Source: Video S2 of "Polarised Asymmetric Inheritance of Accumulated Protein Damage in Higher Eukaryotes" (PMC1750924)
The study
The authors express aggregation-prone polyglutamine proteins in cultured mammalian cells and ask how cells handle accumulated misfolded protein, including in relation to cell division. Other parts of the study use human patient tissue and Drosophila neural precursor cells.

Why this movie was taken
It is one of the live recordings of hamster O23 lung fibroblasts transiently transfected with EGFP-HDQ74, a huntingtin exon-1 fragment with 74 glutamines fused to EGFP. Green shows this protein, either spread through the cell or concentrated in inclusions; there is no separate marker for DNA, centrosomes or cell outline. Cells were grown for about 16 h after transfection, then filmed on a confocal microscope at 37 °C. Single panel; each time point is understood to be a projection of 14 optical planes about 1 µm thick. Images were taken every 10 min; the file has 24 frames. The two frames supplied show no clock or scale bar, and the scale is not stated.

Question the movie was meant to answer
How do the distribution of the polyglutamine protein and the behaviour of the cells expressing it change over time, including during any cell division?

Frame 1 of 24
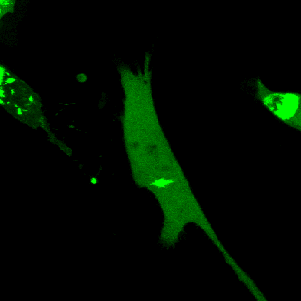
These hamster fibroblasts are making EGFP-HDQ74, a huntingtin fragment whose long glutamine tract lets it self-assemble. While soluble, the protein diffuses through the cell; once a seed forms, monomers join it and build a dense inclusion. In other mammalian cells, dynein carries small aggregates along microtubules toward the centrosome, gathering them beside the nucleus into an aggresome, while chaperones, the proteasome and autophagy try to limit the load. The experiment asks what becomes of such an inclusion as the cell lives on, and which daughter receives it if the cell divides.

The central cell is spread and elongated, with a long thin process at one end, so it is attached and most likely in interphase. It still holds a large soluble pool, seen as even fluorescence, but has already nucleated one compact, spindle-shaped inclusion. The two dim patches nearby are probably nucleoli excluding the protein, which would place the inclusion close to the nucleus; without DNA or centrosome markers, neither point is certain.

Its neighbours show other aggregation states: one carries many scattered inclusions in a dim cytoplasm, consistent with aggregates having drawn down the soluble protein, although lower expression could contribute; another has one large mass with smaller material around it.

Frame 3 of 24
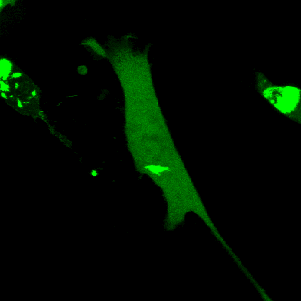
The central fibroblast is crawling, and it carries its inclusion along. Over these 20 minutes its broad end advances as a fan with a new side process, while the lobe at the opposite end pulls in and the trailing process thins. This movement exceeds the drift shared by the stationary debris. In fibroblasts generally, actin polymerization pushes the front while actomyosin contraction and adhesion release draw in the rear, which is probably what is happening here.

The inclusion moves forward with the cell body, tilting only slightly, so it seems held in the cytoplasm behind the presumed nucleus, perhaps by microtubules or intermediate filaments. It already enlarges a little, by roughly a sixth in projected area, so it is probably still adding EGFP-HDQ74. No new foci appear and the soluble pool stays high, so one slowly growing seed remains the only visible site of assembly. The dim patches have become fainter and change pattern, which makes their identity as nucleoli less certain. The cell remains spread, with no rounding to suggest mitosis.

The neighbours keep their aggregates; the large mass in the many-inclusion cell has mostly moved into view rather than formed anew.

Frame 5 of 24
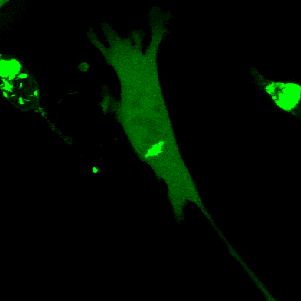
The fibroblast keeps crawling and moves its inclusion as part of the cell body. Its single fan has split into several slender arms, one ending in a broadened tip, and a thin protrusion has appeared on one flank. The cell is probably testing several adhesion sites with local actin-driven protrusions. The rear is less steady: its short lobe drew in, then extended again as a narrower point, so adhesion and contraction there seem to be competing.

The inclusion advances well beyond the shared drift and gains on the rear of the cell, while the faint dim zone ahead of it travels nearly in step. That supports a link to a moving nucleus-centrosome region, though not the nucleolar identity. The inclusion also swings from transverse to oblique, by about 45 degrees in all and mostly in the first ten minutes, without breaking. It therefore behaves as one cohesive body, probably turned by cytoskeletal forces or flow. It continues to enlarge slowly, by roughly another sixth, without new foci elsewhere, so assembly is still confined to the existing inclusion. The cell has not rounded for mitosis.

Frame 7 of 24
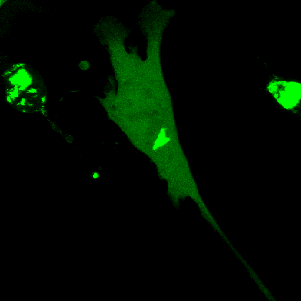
The fibroblast is consolidating its tentative arms into fewer, broader attachments. The slender arms on one side of the front first pull back into a short shoulder, then a broad fan grows there within the last ten minutes, leaving two spread lobes that probably compete for traction. The flank protrusion enlarges and merges with the cell body as cytoplasm fills in behind it. The rear lobe shortens, consistent with actomyosin contraction.

The inclusion again moves forward and turns closer to the cell's long axis. It gains a third point over both steps and becomes wider, with its projected area rising by about 15%, mostly in the second step. New material is probably adding to its flank, although rotation may also expose another face of an irregular body. It does not fragment, and the soluble pool stays high, with no new foci and no mitotic rounding.

The many-inclusion neighbour draws its body, aggregates included, toward its beaded process, becoming more oval, so a heavy aggregate load has not stopped its movement. The other neighbour withdraws its faint protrusion.

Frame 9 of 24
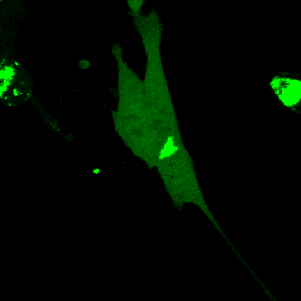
The fibroblast has resolved the competition at its front by letting one lobe go. The broad fan narrows, then collapses to a thin tip as the cleft deepens, while the other lobe spreads and then extends out of view. The nearby flank pulls in, mostly in the first ten minutes, leaving faint wisps that may be retraction fibres. One lobe has probably lost adhesion and been drawn in by actomyosin.

The inclusion now moves steadily rearward relative to the debris. The body behind it widens and the trailing process thins, so recoil or contraction is probably pushing cytoplasm back. Dim patches ahead of the inclusion shift with it, again suggesting mechanical coupling, but similar spots now lie behind it, so not all need be nucleoli. It keeps its three-pointed shape and orientation yet grows by about a fifth in projected area. Growth without turning is hard to explain by a newly exposed face, so it is probably recruiting more EGFP-HDQ74. Mitotic rounding has not begun.

The many-inclusion neighbour reverses, shifting away from its process and partly out of view, which accounts for much of its apparent loss of aggregates. A faint, aggregate-free sheet appears along that process; it is as dim as another cell approaching from beyond and may belong to it.

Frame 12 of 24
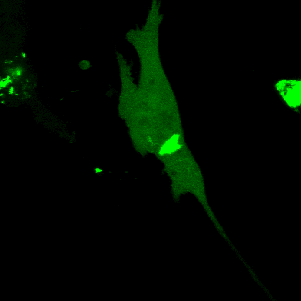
The fibroblast now begins a second site of aggregation while its main inclusion enlarges. A faint trace appears beside the inclusion within ten minutes, then brightens into a small branched structure that persists, with a faint strand reaching toward the inclusion by the end. Soluble EGFP-HDQ74 may be assembling into fibrils there: in other huntingtin-expressing cells, fibrils appear across the cytosol only after a main inclusion is well grown (PMC4785097), and small polyglutamine clusters take branched forms (PMC6322900). Material shed from the inclusion is another possibility. The inclusion broadens progressively, by nearly 30% in area, and swings part-way back toward transverse. Its growth is probably continued recruitment; the soluble signal hardly changes over this interval, so the pool is not visibly depleted.

The leading arm sends out side branches and withdraws them within 10 to 20 minutes, while the rejected lobe thins to a ragged tip. Near the inclusion, the flank opens into a notch, probably through local retraction. The cell remains elongated, without mitotic rounding.

The many-inclusion neighbour loses its rounded outline as the dim cell's sheet spreads over its position, and its bright mass blurs and shrinks. It may be leaving the view or lifting out of the imaged planes; the movie does not show which.

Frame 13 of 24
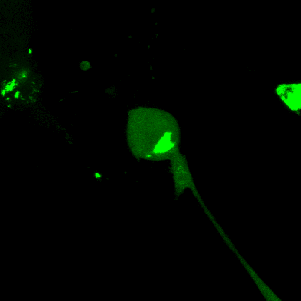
The fibroblast has probably entered mitosis. Within one ten-minute interval it gives up its leading arm and ragged lobe and draws most of its cytoplasm into a smooth, rounded body. In cultured cells generally, Cdk1 activity disassembles focal adhesions while RhoA-driven cortical actomyosin and osmotic pressure round the cell. Small fluorescent specks along the arm's former track are probably fragments left at adhesion sites. The dim patches have gone, as nucleolar and nuclear-envelope breakdown would predict, but without a DNA marker this is suggestive only. Sudden detachment or early death could also round a cell, though it shows no blebbing.

Rounding is incomplete: the tail stays attached, thickening and widening at its far end, perhaps with displaced cytoplasm.

The inclusion survives the collapse whole and stays off-centre, near the tail's base, turning only slightly. The branched structure is now a compact spot near the cortex, so it was probably compacted or re-oriented by rounding. The soluble pool remains high.

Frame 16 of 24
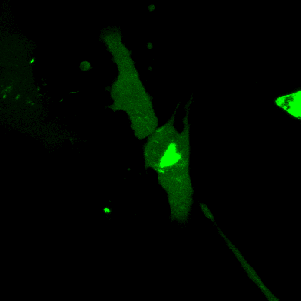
The fibroblast divides, and one daughter inherits the whole main inclusion. The cell first completes its rounding, with the inclusion still off-centre toward the tail; ten minutes later it is two lobes already spreading, and by now two elongated daughters touch only at a narrow contact. This confirms mitosis over detachment or death. Anaphase and furrowing fell between exposures, and the contact may hide a remaining midbody bridge.

The inclusion barely turns and does not split, so cleavage passed beside it, and it keeps enlarging slowly through division. It was perhaps held near one spindle pole, or was simply too large and immobile to cross the division plane; without spindle markers these cannot be separated. The small secondary spot goes to the same daughter, which also shows faint new specks and strands. Both daughters carry soluble EGFP-HDQ74 at similar brightness, so the sister is free only of a large inclusion, not of the protein.

The inclusion-bearing daughter spreads through the old tail stub. The distal process beads as the cell rounds and then shows a gap, so any remaining link to the daughter is too thin to detect here.

The many-inclusion neighbour is now reduced to a few specks where the dim cell spreads.

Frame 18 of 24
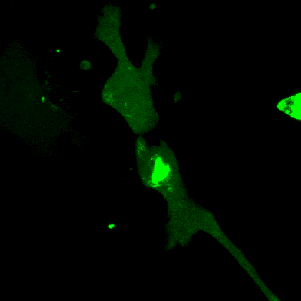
The two daughters are re-spreading as separate migratory cells, and the one without the large inclusion has begun forming small aggregates of its own. Faint strands and specks appear in this sister within ten minutes, then cluster at one flank. Its inherited soluble EGFP-HDQ74 is probably nucleating afresh, though seeds too small to see could have been inherited. In other cells, huntingtin fibrils emerge across the cytosol once a main inclusion is already well grown (PMC4785097), as it was in the mother here.

In the other daughter, the main inclusion turns slightly with little growth of its dense core but gains a fringe of specks and strands, while the surrounding cytoplasm dims. Local recruitment of soluble protein could explain both, but thinning as the cell spreads would also dim it.

The sister extends a flank lobe, withdraws it and sends an arm from the opposite side. The inclusion-bearing daughter drops its spikes, leaving one fragment behind, and recovers the long process: first a faint thread bridges the gap, then cytoplasm refills it in the last ten minutes. The process was therefore probably joined all along by an undetectably thin thread, unless the cell reconnected with it. The daughters now meet at a narrow tip, possibly a late intercellular bridge.

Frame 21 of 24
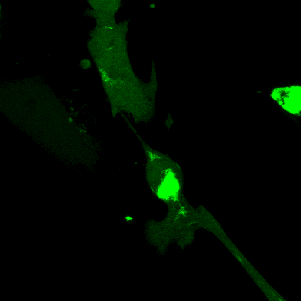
The daughters are pulling apart as independent migratory cells, drawing the contact between them into a long, thin strand. It is probably the late intercellular bridge, although a retraction fibre could look the same; complete abscission is not visible. Both cells supply the separation, in turn. The inclusion-bearing body draws away from the contact over the first 20 minutes and then nearly stops. The sister, after spreading two arms, withdraws one to a spike, and within the last ten minutes its body surges into the other.

The sister still lacks a large inclusion, but its flank cluster grows, lengthens into streaks and is joined by new strands further forward. That supports continuing assembly from its inherited soluble pool. The inclusion-bearing daughter keeps its mass whole while its projected area rises by a quarter to a third, partly because the surrounding fringe merges into it. A branched cluster brightens on its tail side and another persists at the bridge base, while its cytoplasm grows dimmer than the sister's, consistent with local recruitment.

This daughter also narrows behind the inclusion while a broad lobe spreads beyond, so its heavy aggregate load has not stopped protrusion or contraction.

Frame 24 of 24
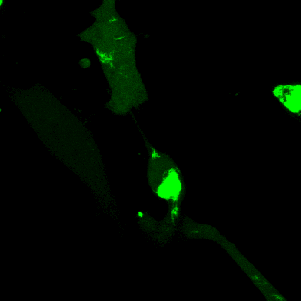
The two daughters end the movie with unequal aggregate loads, and 90 minutes after division was first evident, the sister still lacks a large inclusion. She is not free of aggregation, though. Her flank cluster brightens and branches steadily into a small network, about doubling in signal over these 30 minutes, and her other strands persist while her soluble pool stays comparatively high.

The inclusion-bearing daughter keeps one cohesive mass, which enlarges by only about a tenth. The cluster on its tail side stretches into streaks along the narrowing neck, probably aligned by tension or cytoskeletal filaments, and small foci show farther along the process. Its cytoplasm dims most in the lobe and process base. Recruitment into aggregates could contribute, but the lobe is also thinning and retracting.

The connecting strand becomes fainter, and its middle is lost for one frame before a faint trace returns, so abscission is still unproven. The sister swaps her spike for a pointed protrusion on the opposite flank, and a dim, inclusion-free neighbour extends a tapered end, so all three cells remain motile.

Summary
EGFP-HDQ74 exists as a diffusing pool and as assemblies that can recruit more of it. At 0 min the central fibroblast held abundant soluble protein and one small inclusion, which it carried and turned while crawling. The inclusion enlarged throughout, about 2.5-fold in projected area by 110 min, when faint branched material had appeared beside it. The cell rounded at 120 min without dispersing the inclusion. It divided between about 130 and 140 min, and by 150 min one daughter held the whole inclusion plus the small secondary focus. Both daughters re-spread and moved apart, joined by a thin strand still faintly traceable at 230 min. Small aggregates appeared in the sister by 160 min and formed a network by the end.

By the end the inclusion's area was roughly four times its starting value. It grew even while its orientation was steady, so rotation alone cannot explain this, though saturation hides its true content. Diffuse signal fell by about a quarter before division, but static debris faded similarly, so bleaching could account for that. After division it fell by about a third near the inclusion and a fifth in the sister, while the debris and an inclusion-free neighbour stayed nearly steady; recruitment probably contributes there, with cell thinning.

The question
The movie clearly shows, for this one cell, that an inclusion-bearing fibroblast can crawl, enter mitosis and divide, and that its large inclusion passes intact to one daughter (frames 12, 13, 16 and 18). It goes from spread to two lobes within 30 min, about as fast as a cell with only diffuse protein in the same study. Both daughters receive soluble protein, and both later contain small aggregates (frames 18, 21 and 24), so inheritance is unequal rather than all-or-none. Soluble protein apparently shifts into aggregates over time, but this is only partly answered because fluorescence was not calibrated. Anaphase and furrowing fell between exposures. One division without DNA, spindle or centrosome markers cannot show whether the partition was directed or accidental, nor whether either daughter benefits. Complete abscission was not shown.

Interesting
1. The sister makes branched, strand-like aggregates rather than one compact mass (frames 18–24). She may have inherited invisible seeds, or her soluble protein may have nucleated afresh. Elsewhere, huntingtin fibrils arise across the cytosol only after a main inclusion is well grown (PMC4785097). The aggregation is clear; its origin is uncertain. Photoconverting the soluble pool or the inclusion before mitosis, with faster high-resolution imaging, would trace the source.

2. The inclusion enlarges, and its daughter's cytoplasm ends dimmer than her sister's. The inclusion may act as a sink, as aggresomes of a similar fragment do in HEK cells, where cytosolic signal falls as they grow (PMC6322900). I am moderately confident. Calibrated volumetric imaging with a volume marker and bleaching controls, plus FRAP of the inclusion, would test it.

3. The inclusion swings from transverse toward the long axis and part-way back without breaking (frames 1–12), often shifting with dim patches that may belong to the nucleus. It may be tethered near the nucleus or centrosome, and such a tether could bias inheritance. Rotation is fairly clear; tethering is speculative. Nuclear, centrosome and vimentin markers, with dynein inhibition or microtubule depolymerization, would test it.

